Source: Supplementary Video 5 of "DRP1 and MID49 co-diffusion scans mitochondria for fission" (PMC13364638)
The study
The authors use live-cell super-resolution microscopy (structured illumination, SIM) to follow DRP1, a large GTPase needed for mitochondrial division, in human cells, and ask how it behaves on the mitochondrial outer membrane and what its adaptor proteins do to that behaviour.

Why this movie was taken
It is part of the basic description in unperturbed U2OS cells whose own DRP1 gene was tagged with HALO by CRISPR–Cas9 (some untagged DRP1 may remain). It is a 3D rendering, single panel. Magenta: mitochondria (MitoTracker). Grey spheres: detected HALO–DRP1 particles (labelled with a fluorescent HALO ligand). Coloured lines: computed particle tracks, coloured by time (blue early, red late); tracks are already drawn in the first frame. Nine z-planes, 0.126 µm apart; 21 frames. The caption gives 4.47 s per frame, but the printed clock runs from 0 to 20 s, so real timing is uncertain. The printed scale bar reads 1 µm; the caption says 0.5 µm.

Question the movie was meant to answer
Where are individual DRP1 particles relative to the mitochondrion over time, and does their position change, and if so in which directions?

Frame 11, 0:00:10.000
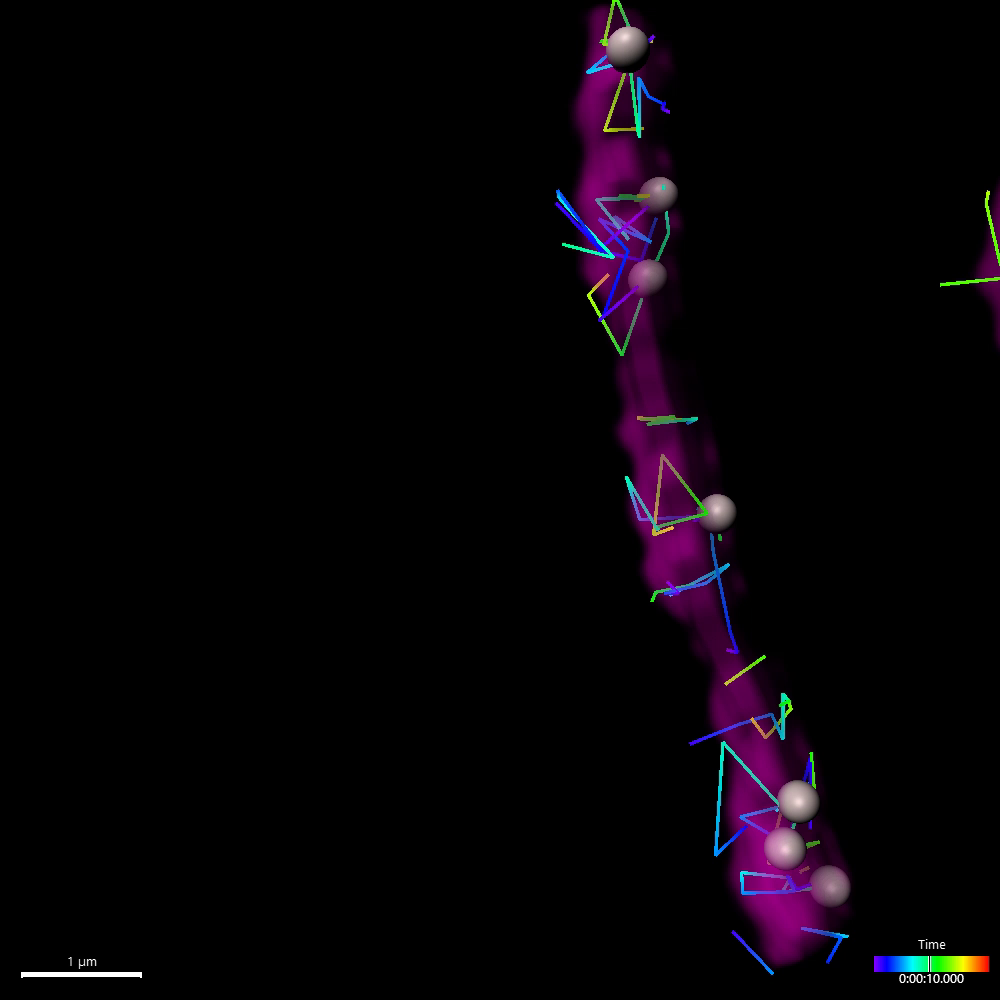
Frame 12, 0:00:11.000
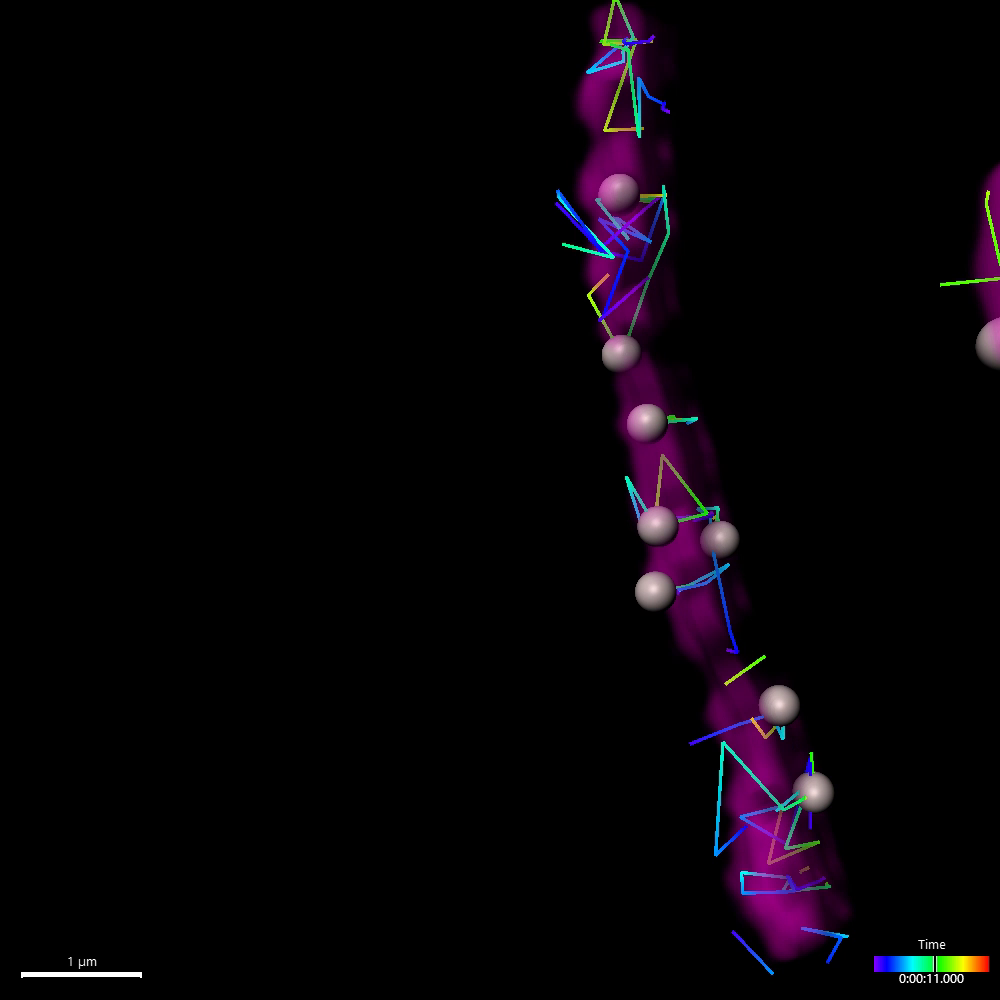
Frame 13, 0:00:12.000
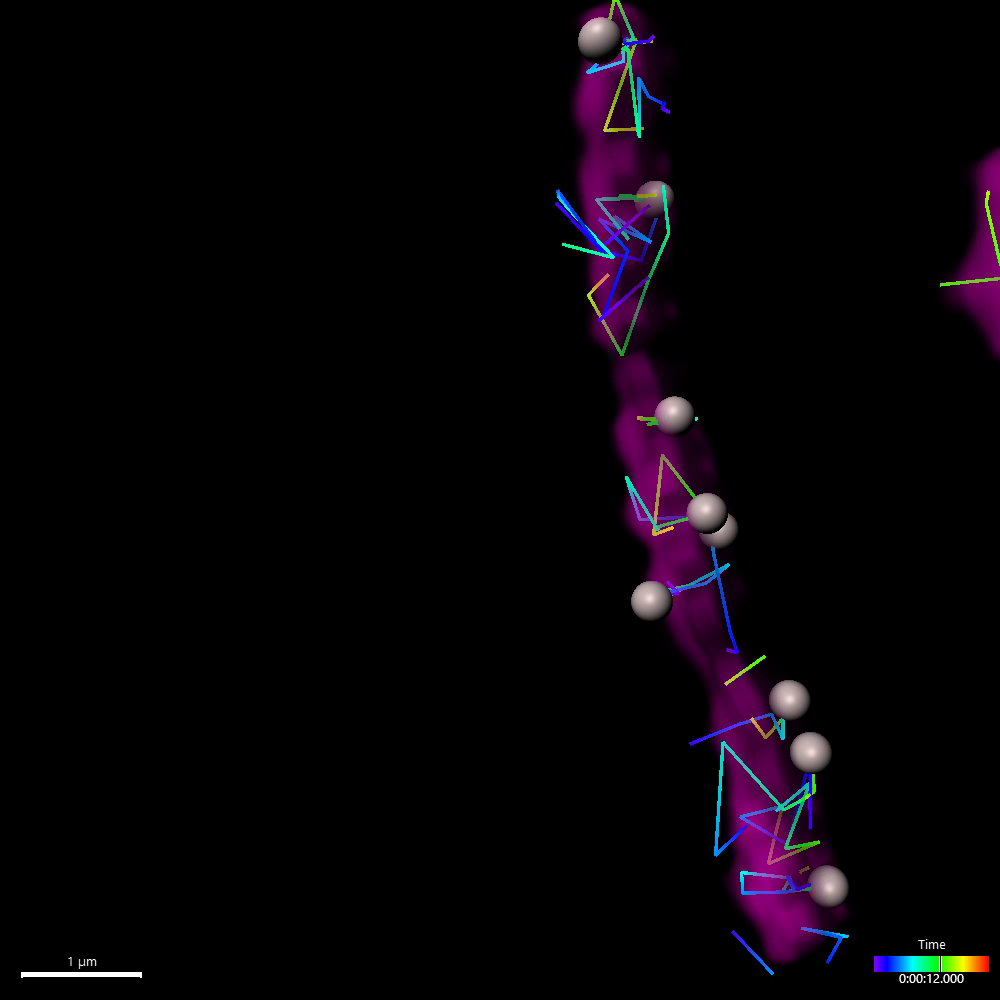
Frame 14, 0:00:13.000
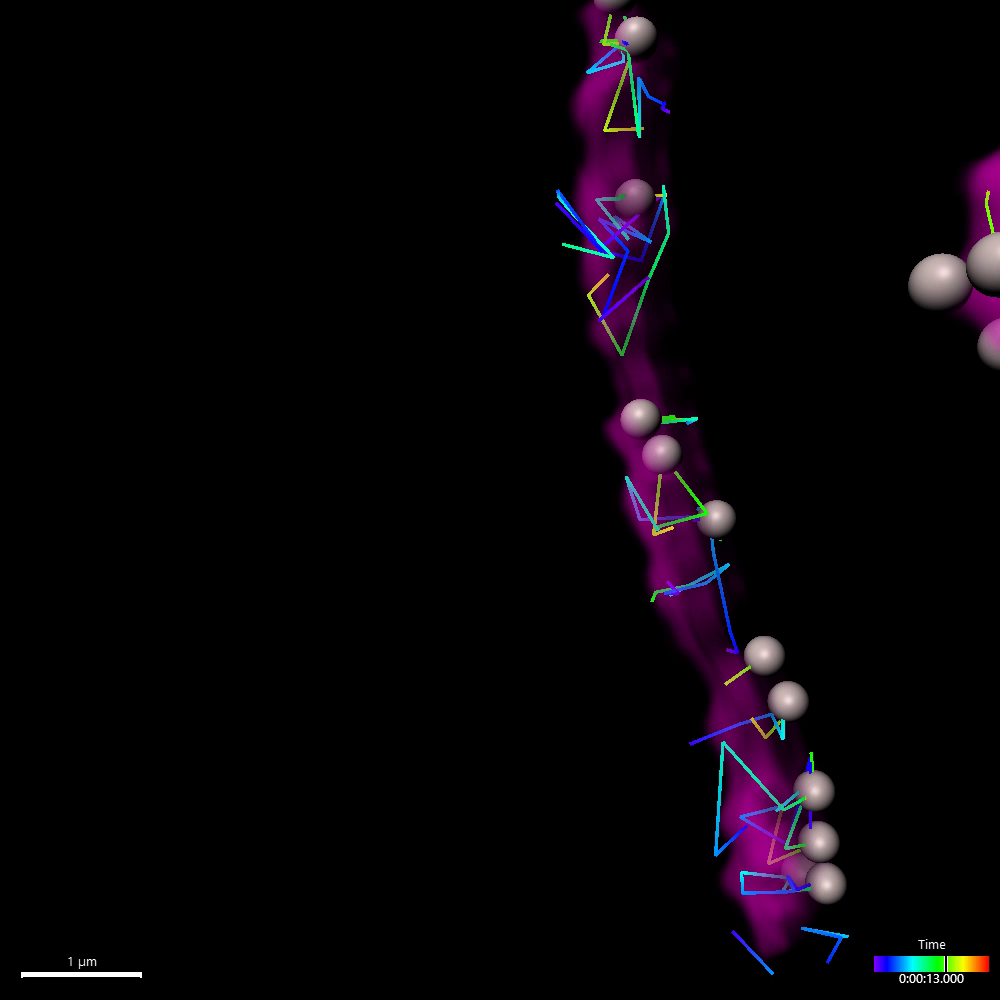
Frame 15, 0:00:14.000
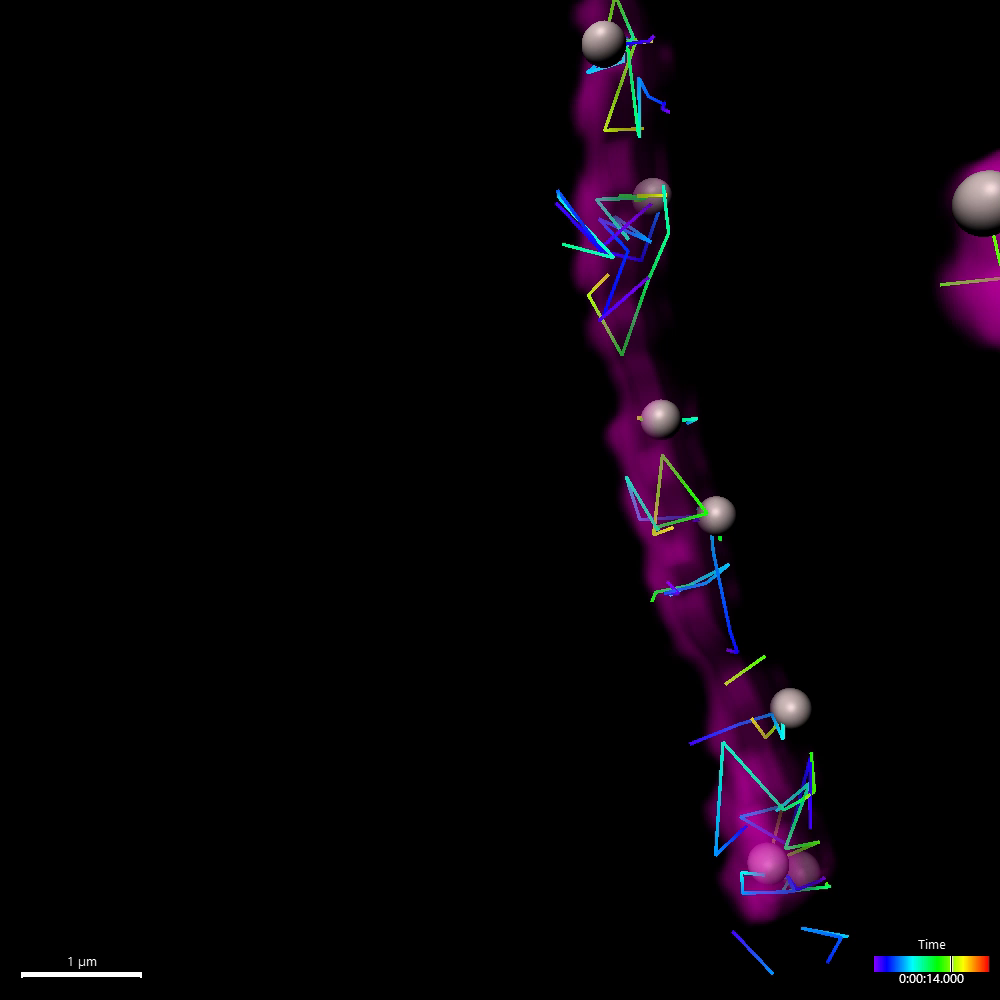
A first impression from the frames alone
Two DRP1 assemblies on either side of the neck swing crosswise in phase, while other assemblies do not. Seen: from frame 12 to frame 17 the bulge particle and the below-neck particle, almost 2 µm apart on the printed bar, reverse at every time point and do so together, out, back, out, back, out. Steps are roughly 0.15-0.35 µm and lengthwise change is almost nil. Over the same frames the mid-tubule particle on the opposite-facing flank, when detected, stays within about 0.1 µm crosswise, and another at the start of the lower segment is nearly still through frame 15. The particle near the upper tip appears to swing the opposite way for about three steps. The mitochondrial outline barely follows. The notes flagged only one shared step and suggested rolling. Inference: a single shift of the whole field or of the DRP1 channel does not fit still and opposed particles. Local twisting or rocking of the segment around the neck could carry both assemblies, making part of the apparent diffusion mechanical. Alternatively, correlated depth error could project onto this view's crosswise axis, with still particles held at the edge of the thin stack. Either reading changes how crosswise motion is interpreted. The sample is only five steps.

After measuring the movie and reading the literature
DRP1 'swing' runs along microscope depth
In one mitochondrion, two DRP1 particles really do jump to and fro together for five steps, but the jumps run roughly along the direction that appears to be microscope depth, the particles that look still lie on one flat face of the imaged slab, and no shared timing is found among the particles as a whole.

What could not be tested comes first. Raw depth coordinates, fixed cells and an independent 3D movie are not available, so the cause of the motion is inferred, and everything here concerns one mitochondrion.

DRP1 particles are thought to walk round the mitochondrial tubule. The first reader saw two, on either side of a thin neck, swing together for five steps while others stayed still, and proposed a twisting organelle or a depth error. The swing is there: signs agree at 5 of 5 steps, r=0.96, although two bulge fits are poor.

Supplementary Video 4 is the same mitochondrion and detections from another angle (27 matches; 0.22 pixel in a two-view model). It is no replicate, but it lets depth be recovered for 128 detections.

Of 120 well-matched detections, 27 lie within 0.45 sphere radius of one flat plane. The tightest 18 span 0.10 radius, against at least 0.46 in 40 simulations with uniform depth. A curved tubule has no such face; a stack boundary does (inference). The opposite face shows no similar pile-up (5 detections), which speaks against a simple two-sided clip. The below-neck swing is 8 degrees from this plane's normal, up to 17 for other assumed fields of view, and the bulge swing, from four positions, is close to it. The two still particles lie on the plane. Away from the plane, depth steps (32) are 2.6 times sideways steps (interval 1.85-3.86); walking round a round tube should make them similar (inference).

Is the shared timing special? Across particles, 27 of 55 step pairs share a sign once edge-held pairs are removed (P=0.46). The test would detect a shared jitter of 0.8 radius, not 0.5. For this pair, a five-sign match has a chance of 0.03-0.05, and about ten pairs could have been chosen. Two results go against coincidence: joint in-phase alternation is rarer (0.002-0.014 for a pre-chosen pair), and depth has frame-to-frame memory (r=0.69), so the independent-draw null is too generous. A local rocking is therefore unlikely but not excluded, since edge-held neighbours are blind to it.

The paper cites these two videos as confirming motion round the tubule. I opened Figs 1 and ED 2 and 4 and one page of the review file and found no treatment of paired motion, face-held detections or depth error. Earlier 3D-SIM work already left circling unresolved (PMC4755738).

Verdict: a real pattern in the rendering, probably ordinary or artefactual. What remains is a caution: 27 of 120 detections lie at one face, so circling read from these two videos may be partly clipped.

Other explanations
(a) Real, independent movement round the tubule, as the paper says, with coincidental phase; it may supply much of the depth movement and the frame-to-frame memory. Against it as sole cause: depth steps 2.6 times the sideways ones away from the face, where a round tube should give similar values (inference). About 22%. (b) Local twisting or rocking carrying both particles. For: in-phase alternation is uncommon by chance (P 0.002-0.014 for a pre-chosen pair). Against: the tip particle moves oppositely for 3 of 4 steps and the outline hardly follows (first reader; not measured here). Edge-held neighbours cannot test it, so it is not excluded. About 8%. (c) Stage, focus or channel jitter shared by the field. Against: no synchrony in 27 of 55 same-sign pairs; an injected shared shift is detected at 0.8 radius (P=0.01) but not at 0.5 (P=0.08) once edge-to-edge links are removed, so smaller jitter is not excluded. Odd/even mean depth step 0.20 +/- 0.20 radius. About 5%.

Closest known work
Nearest: PMC4755738 (opened, passages): Drp1 puncta move in 3D-SIM with 4.5 s frames in U2OS and seem to encircle the mitochondrion, but resolution 'is not sufficient to answer this question definitively', and the mitochondrion's own motility complicates scoring. Same caution about circling; no paired swing or stack-face measurement. PMC3183067 (opened, passages): on tubular membranes, crosswise steps are limited by tube diameter and can mislead; axons and artificial tubes, nothing on stack edges. PMC13364638 (source, opened): same data and the claim of motion round the tubule; in passages read it does not treat pairwise phase or face-held detections. PMC9981587 (search abstract only): 3D tracking often has anisotropic precision. What is left as new is only a measurement caution specific to Videos 4 and 5.

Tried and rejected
Depth from sphere radius alone (too noisy; used only to help the two-view model). Plane-spacing comb in depth: best 0.37 against 0.30-0.33 in jittered controls, but the best direction was along the tubule; not used. Normal from the other mitochondrion: one main-movie match only, similar direction; the ring-radius version scattered too widely (sd 6-14 radii). Odd/even frame jitter: none. My earlier statement that the synchrony test detects a half-radius shift holds with all links (P=0.046) but not without edge-to-edge links (P=0.08). Independent redrawing of depth at each frame is contradicted by the pooled lag-one correlation.

